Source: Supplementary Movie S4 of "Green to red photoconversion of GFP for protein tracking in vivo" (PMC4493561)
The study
The authors irradiate small regions of GFP-expressing samples with a 405 nm laser on a confocal microscope and record green and red fluorescence, using purified protein and living plant, Drosophila and rat cells.

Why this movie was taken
It is the test in Nicotiana benthamiana leaf epidermal cells transiently expressing EGFP in the cytosol after Agrobacterium infiltration. These cells are puzzle-shaped, with a large vacuole that pushes the cytosol against the plasma membrane. The white circle marks the region irradiated with 405 nm light (70% laser power, 30 iterations, repeated every 22 s). Three panels show the same field: top left, red channel (emission about 580–640 nm); top right, green channel (about 505–530 nm, EGFP); bottom left, the two merged. The bottom right is empty. The printed clock runs from 0 to 410 s over 95 frames, about 4.4 s apart on average. Scale bar 20 µm.

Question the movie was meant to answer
Does the signal in the green or red channel change during repeated local irradiation, and if so when and where, inside and outside the circle?

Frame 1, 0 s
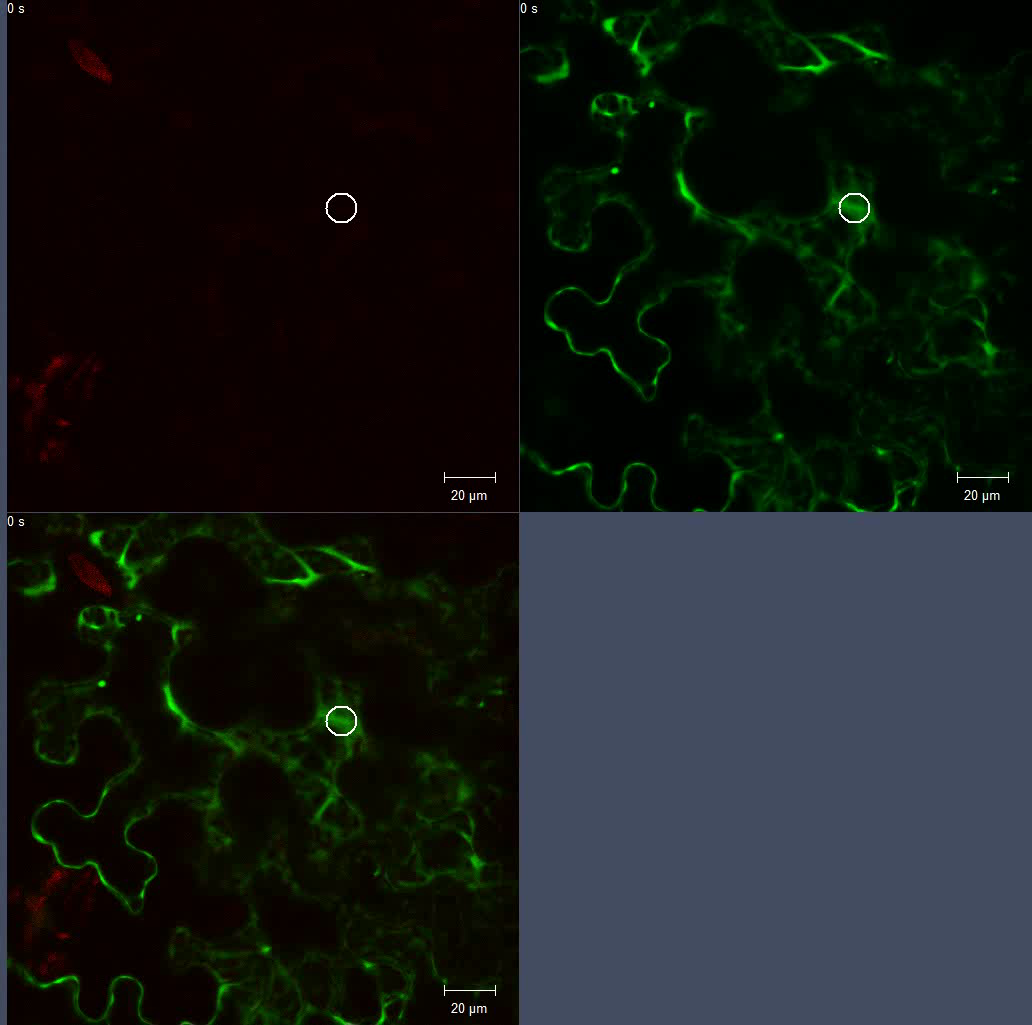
These leaf epidermal cells hold their EGFP in a very thin cytosol, because a large vacuole fills most of each cell and presses the cytosol against the plasma membrane. In the green channel, lobed outlines mark this peripheral layer in cross-section. Meshworks probably show it face-on, with strands crossing around EGFP-free spaces that are mostly vacuole. Brightness varies, as expected when transient expression differs between cells and the optical section cuts them at different depths. In living plant cells, actin-myosin streaming and diffusion keep the cytosol mixed, so soluble EGFP can leave a small spot and be replaced within seconds.

The experiment asks what 405 nm light does to EGFP in place. Bleaching would dim its normal emission, whereas conversion of the chromophore to a red-emitting form would add red signal. Streaming or diffusion could then carry either change beyond the circle.

At the start, the roughly 12 µm target contains a patch of EGFP-rich cytosol but no red signal above background. Red emission comes only from a spindle-shaped body and a cluster near the field's left edge. Both lack matching EGFP, so they are probably autofluorescent, perhaps a stomatal pore's cuticle or damaged material, and provide an internal reference for new red signal.

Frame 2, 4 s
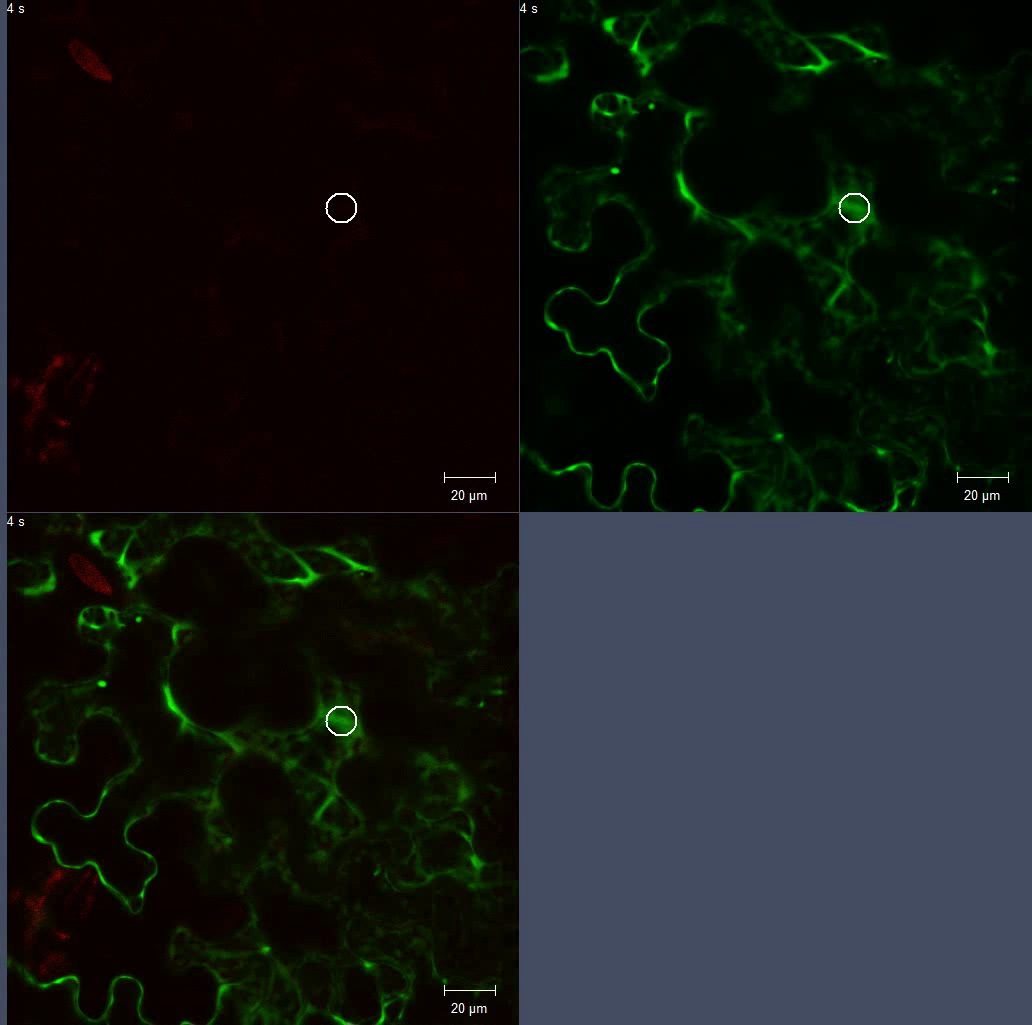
The EGFP-bearing cytosol kept its overall arrangement over these 4 s. The target patch is about as bright as before and no red signal has appeared inside it, so neither bleaching nor red conversion is detectable. Either the first 405 nm pulse has not yet been delivered, or its effect is too small or too quickly diluted to see. The frames cannot separate these, so this interval serves best as a baseline.

The meshwork near the circle shows only slight differences, no larger than frame-to-frame flicker. That does not mean the cytosol is still: soluble EGFP can flow or diffuse through a stable layer without changing its outline. The persistent patch is probably a thicker pocket of cytosol, though a nucleus, which EGFP is small enough to enter, is also possible. The red-emitting bodies near the left edge are also unchanged, as expected of autofluorescence.

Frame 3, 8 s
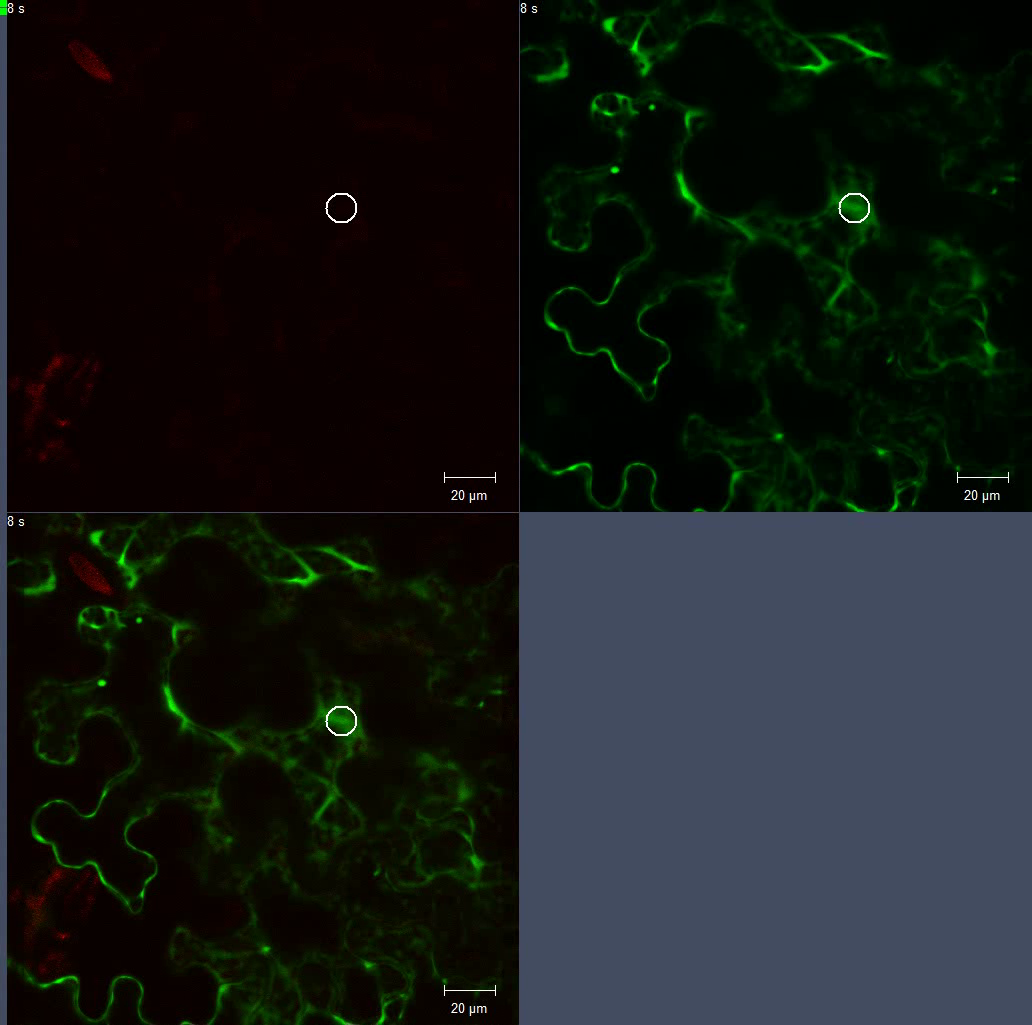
The EGFP pool has not visibly responded by 8 s. The patch inside the circle keeps its brightness and shape, and red signal there is still at background, so neither bleaching nor red conversion is detectable. These frames still cannot show whether a 405 nm pulse has been delivered.

The peripheral cytosol of cells far from the circle also holds its EGFP brightness, so imaging itself is causing no obvious bleaching over three scans. That makes these cells a useful comparison if the target dims later. The strands crossing below the circle keep the same junctions, with differences no larger than flicker. In other plant epidermal cells, such strands often remodel over seconds to minutes as actin and myosin drive streaming, so 4 s may be too short to reveal it here. The patch's persistence fits either a nucleus or an anchored pocket of cytosol.

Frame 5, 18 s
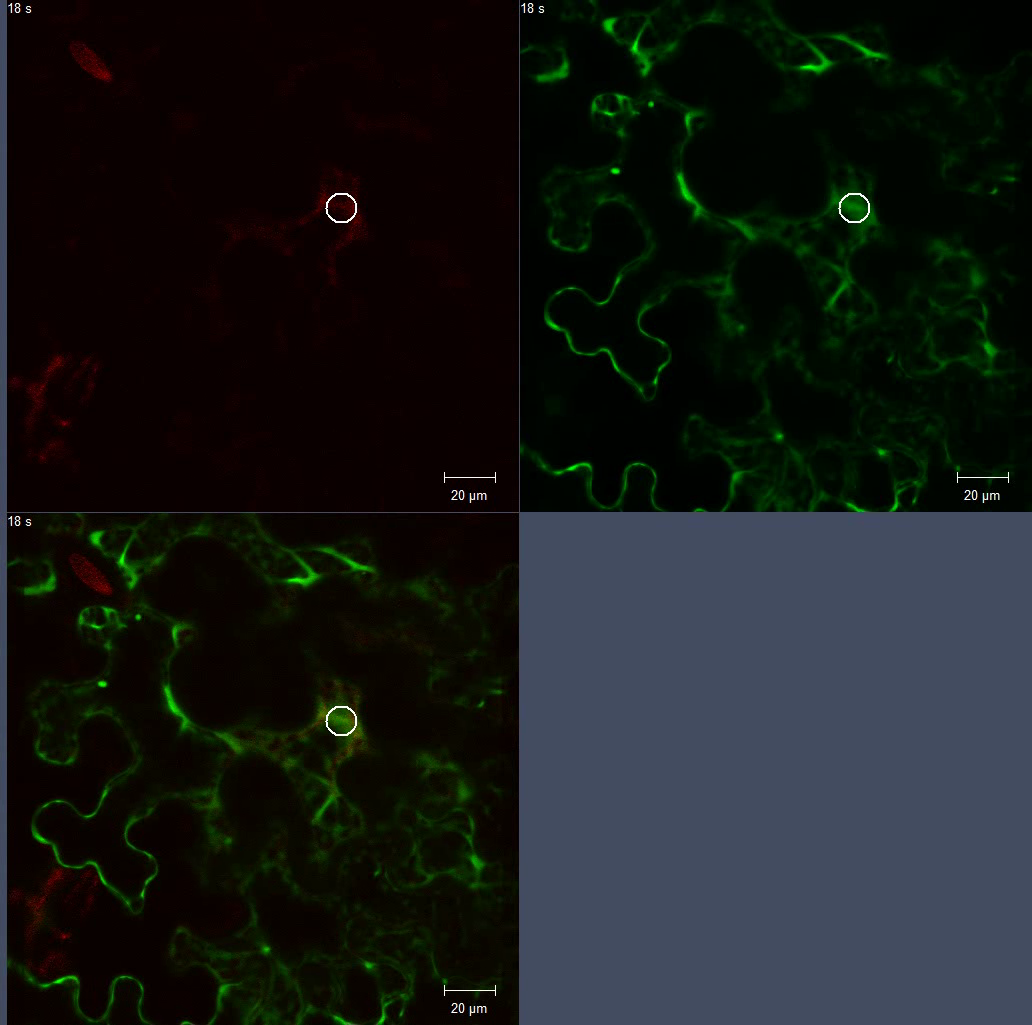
The first 405 nm pulse has probably now been delivered, because red emission appears in the EGFP-bearing cytosol around the target. It is absent at 8 s, strong at 14 s and much weaker at 18 s. Appearing at the irradiated site while the autofluorescent bodies hold steady, it fits conversion of some EGFP to a red-emitting form.

By 14 s the red signal already extends beyond the circle, and by 18 s it fades there and reaches faintly along connected cytosol, some 40 µm to one side and down a strand below. The converted protein is therefore probably mobile, carried by diffusion, streaming or both. Dilution would explain much of the fading, though bleaching or reversion may contribute.

EGFP's normal emission in the target dips by about a fifth at 14 s and is back within about a tenth of its starting level by 18 s. Little of this dip is local: cells far from the circle dim by up to about 15% in the same scan and recover alongside, so it is largely an imaging effect after the pulse. Either few molecules converted or fresh EGFP replaced them. The patch inside remains less red relative to EGFP than its surroundings, perhaps because it is a separate compartment such as a nucleus.

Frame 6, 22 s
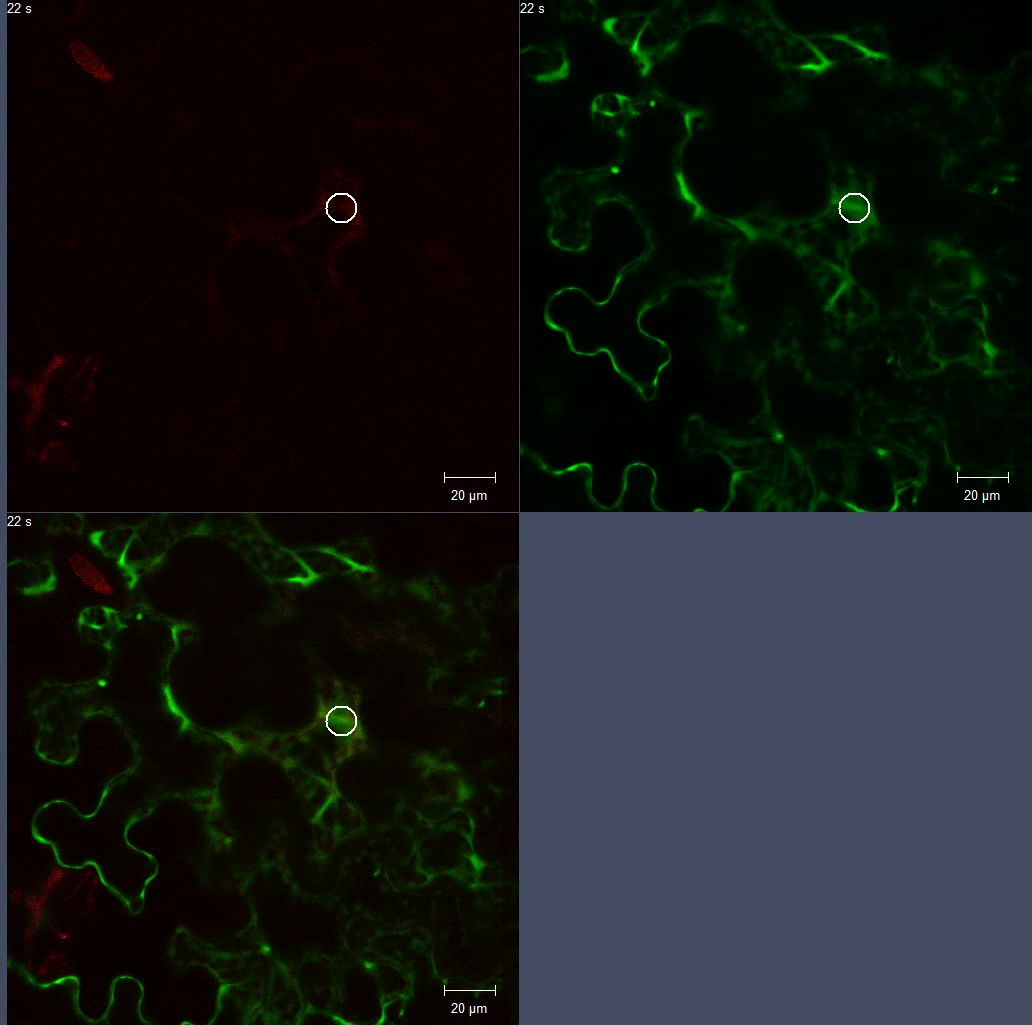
The converted EGFP keeps spreading and thinning out through the irradiated cell's cytosol. Red emission around the circle is somewhat weaker than at 18 s, while a faint trace now follows the strand further down and outlines more of the thin layer around the neighbouring vacuole-filled space. The farthest traces are close to background. The autofluorescent bodies stay steady, so the decline is not a loss of detection.

The decline is smaller than between 14 and 18 s, as expected when steep concentration differences even out first. Free GFP in other cells' cytosol could diffuse roughly 25 µm in 8 s, and plant streaming can reach several µm per second, so either could contribute. No new rise in red marks a second pulse yet.

EGFP's normal emission is unchanged, so no lasting depletion is detectable. My earlier nuclear explanation for the less red patch is weak: a directly irradiated, slowly exchanging compartment should retain converted protein.

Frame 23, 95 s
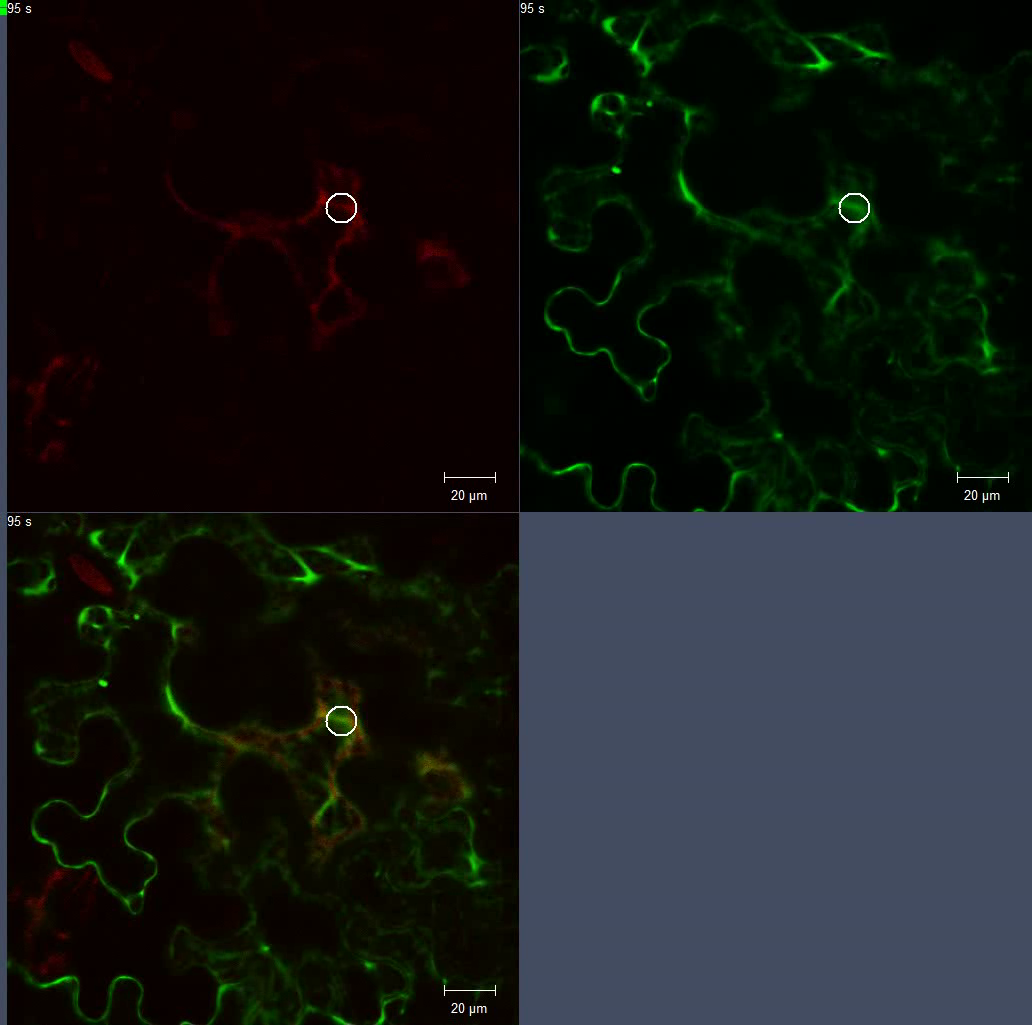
The irradiated cell is accumulating red-emitting protein with repeated 405 nm pulses, converting new EGFP faster than the red form is lost. Red signal around the circle jumps between 73 and 79 s, probably the fourth pulse, then falls over the next scans. By 95 s it remains well above its 22 s level and now traces cytosol around vacuole-filled spaces as far as about 65 µm from the target. This persistence makes rapid reversion an unlikely cause of the earlier fading and favours dilution by diffusion, streaming or both.

A separate EGFP-bearing patch about 45 µm away has also reddened, probably through cytosol connected outside the optical section, although plasmodesmal transfer is possible. Brightly expressing cells elsewhere stay free of red, and the autofluorescent bodies do not brighten, so neither routine imaging nor increased detection explains the gain.

EGFP emission looks modestly weaker in the meshwork near and below the target, consistent with conversion plus bleaching, though slight focus drift could contribute.

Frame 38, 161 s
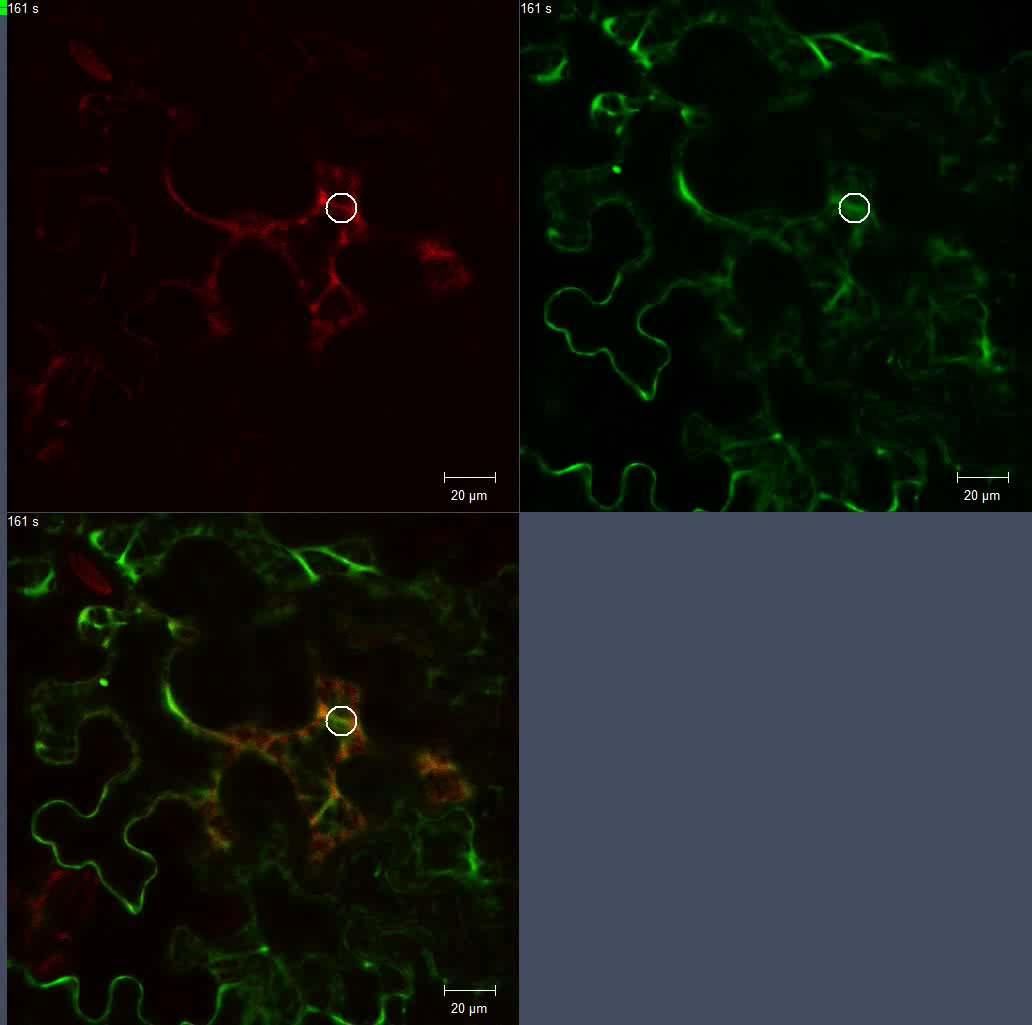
Converted EGFP keeps accumulating and has now reached cytosol about 100 µm from the target. The red signal jumps around the circle between 139 and 145 s, probably the seventh pulse. It then declines there, while faint red becomes clearer along the lobed outline and small ring far to the side. The delay fits protein made at the target and carried outward by streaming and diffusion. The separate patch 45 µm away is also redder.

This corrects my earlier comparison: some of the bright cytosol I treated as belonging to other cells is exchanging with the target. It probably belongs to the same large cell, though plasmodesmal transfer remains possible. Bright outlines at the field's lower edge still lack red, which argues against EGFP bleed-through or conversion by routine scanning.

EGFP's normal emission is weaker near the target and in its reddened surroundings, while the distant lobed outline stays bright. That fits local conversion plus bleaching, with partial replenishment; a small focus shift could contribute.

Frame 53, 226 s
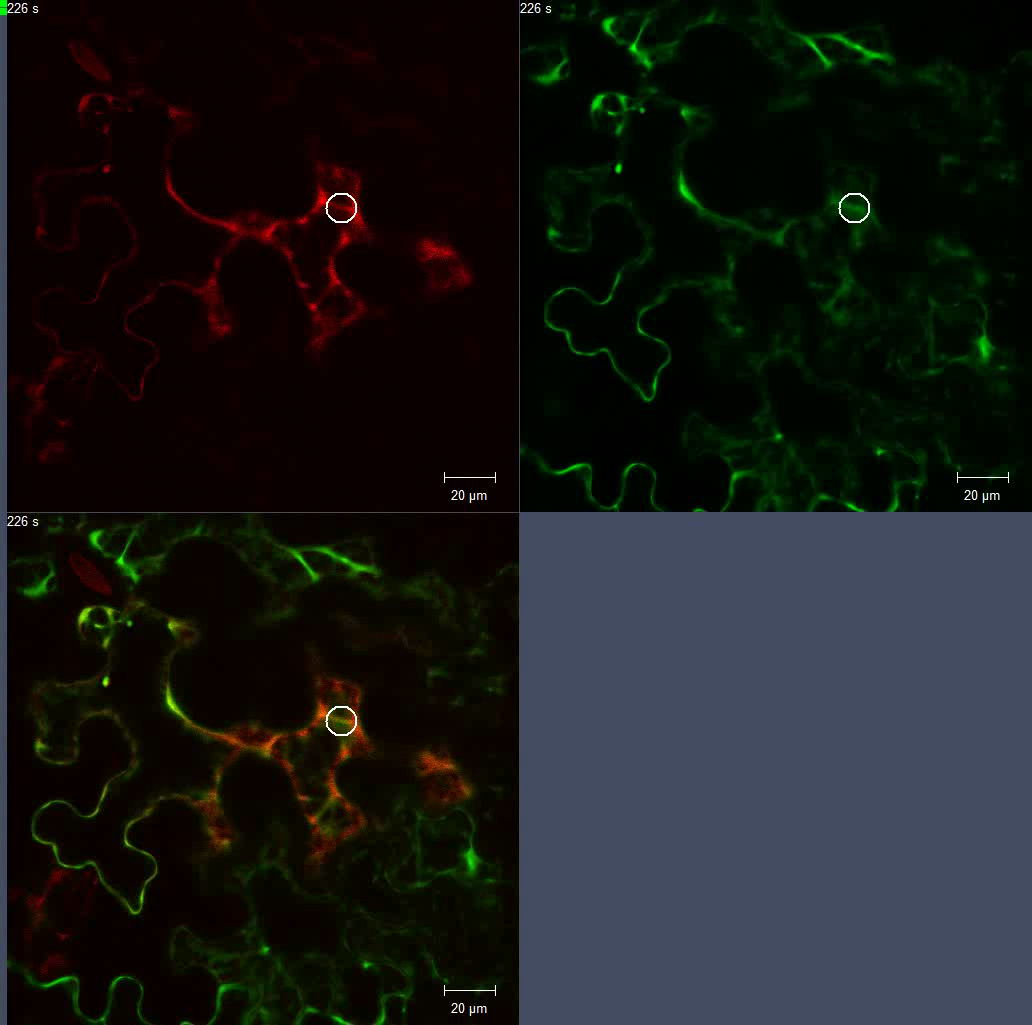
Ten pulses in, probably, the red-emitting EGFP is filling one connected cytosol. The latest jump comes around the target between 204 and 210 s and partly falls back by 226 s, whereas the distant cytosol gains red gradually. Red emission now traces the whole lobed outline, to its tip about 110 µm away, and the small ring is much redder than at 161 s. Each pulse's product apparently spreads before the next arrives, raising the level throughout.

EGFP-bright cells along the lower edge and beside the reddened patch remain free of red. That sharp limit favours a single large cell over plasmodesmal transfer as the route to the lobed outline. The cell above the target is less clear-cut: its EGFP-bright strands now carry a faint red trace, far weaker for its EGFP content than the lobed outline. It could come from slow transfer through plasmodesmata, conversion by stray 405 nm light, or overlapping cytosol from the irradiated cell.

Normal EGFP emission has weakened further in the meshwork below the target but is largely preserved in the lobed outline, so much unconverted EGFP remains. The spindle-shaped body has, if anything, dimmed slightly since the start, which again argues against increased detection.

